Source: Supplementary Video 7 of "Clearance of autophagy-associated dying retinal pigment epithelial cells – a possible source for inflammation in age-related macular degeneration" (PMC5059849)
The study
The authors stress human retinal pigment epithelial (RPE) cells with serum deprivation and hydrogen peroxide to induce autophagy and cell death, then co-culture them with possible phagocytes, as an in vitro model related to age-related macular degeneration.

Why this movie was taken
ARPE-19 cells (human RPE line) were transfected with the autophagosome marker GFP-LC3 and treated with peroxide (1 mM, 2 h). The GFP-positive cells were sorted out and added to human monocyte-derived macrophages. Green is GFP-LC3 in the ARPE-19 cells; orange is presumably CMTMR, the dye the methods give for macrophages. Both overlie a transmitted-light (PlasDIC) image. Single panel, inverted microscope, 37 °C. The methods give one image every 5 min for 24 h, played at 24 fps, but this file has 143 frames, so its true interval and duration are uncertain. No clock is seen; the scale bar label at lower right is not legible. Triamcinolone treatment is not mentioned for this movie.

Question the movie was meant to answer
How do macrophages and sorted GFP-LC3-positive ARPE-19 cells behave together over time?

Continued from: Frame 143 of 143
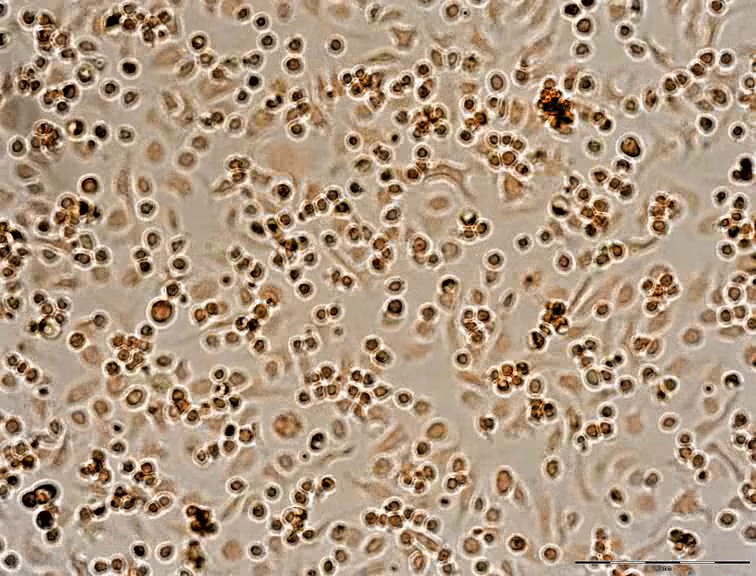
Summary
Human macrophages contacted and handled peroxide-stressed ARPE-19 cells, whose GFP-LC3 was lost cell by cell. The interval is unconfirmed: 5 min would make the movie about 12 h, while the stated 24 h would need about 10 min per frame. Times below assume 5 min and would double otherwise. At frame 1, about a dozen mostly round targets were strongly labelled. By frame 25 (about 2 h), mobile round cells had grouped around several. Several weaker targets failed between frames 28 and 37, and another near frame 59. From about frame 28 onward, dark round bodies repeatedly appeared over or in targets. The central cell broke up at frames 81 to 90 (about 7 h), the rosette target beside the spindle-shaped cell at frames 73 to 82, and the formerly isolated cell paled by frame 94. The last bright cell, at left, dispersed at frames 126 to 129 (about 10.5 h), and no bright cell is evident at frame 143. One weakly labelled cell instead spread and stayed intact. Peroxide injury, perhaps worsened by macrophage handling, probably caused membrane failure in the others.

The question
The movie answers partly. Macrophages repeatedly contact GFP-LC3-positive cells, sometimes hold them for long periods, and appear to deform or divide some (frames 59 to 94). Targets then lose signal asynchronously, and macrophages remain mobile to the end. Contact does not fix the timing: some targets stay bright through many visits. Some mixed GFP and CMTMR signal on macrophages (cluster edge, frames 66 to 73; beside the spindle, 74 to 80; lower edge, 98 to 100) is compatible with uptake of pieces. Complete engulfment is not demonstrated, because no target is followed from open contact to a closed compartment inside a macrophage, and overlap in one focal plane can mimic uptake. Uniform bleaching cannot explain the losses: over the first 60 frames the four strongest targets kept roughly two thirds or more of their signal, while several weaker ones lost about half within 20 frames. Without a control lacking macrophages, their contribution to the deaths is unknown.

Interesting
First, a sequence recurs. A dark round body fills the target's middle, leaving a GFP-LC3 rim; in the left-edge cell (frames 43 to 52) and the formerly isolated cell (64 to 76) the signal then refills, so it had been masked rather than lost. The dark body next sits at the target's edge, and the target pales beside it. The last cell shows a dark centre before dispersing too (116 to 129). Small macrophages may climb onto or push into targets and weaken them, or may be drawn to cells already failing (recurrence fairly sure, cause unsure). Confocal z-stacks with membrane dyes on both partners would separate overlying, invading and engulfing cells from a condensing nucleus.

Second, several targets paled and spread before vanishing. This suggests lysis before or instead of sealed uptake (moderate confidence); in other work, apoptotic cells that phagocytes do not remove in time progress to secondary necrosis, with a permeable membrane [PMC13631255]. A membrane-impermeant DNA dye, plus a pH-resistant fluorescent label, would separate rupture from acid quenching; cultures without macrophages would reveal spontaneous death.

Third, the faintly labelled round cell beside the bright rosette target at frame 1 can be followed into a wedge (frames 37 to 42), a spindle (from about 46) and an oval that persists to the end. It is probably an ARPE-19 cell that recovered and re-spread while its bright neighbour was lost (shape change sure, identity moderately sure, because the label is weak and fades late). An independent ARPE-19 nuclear label would test whether milder injury or low reporter expression marks such survivors.

Fourth, the small round cells are far more mobile than the flattened ones and gather into compact groups, even away from bright targets. They may be a different activation state, incompletely differentiated monocytes or another leukocyte (clustering fairly sure, identity unsure). CD14, CD68 and CD3 staining, integrin blockade and macrophage-only cultures would help distinguish these.

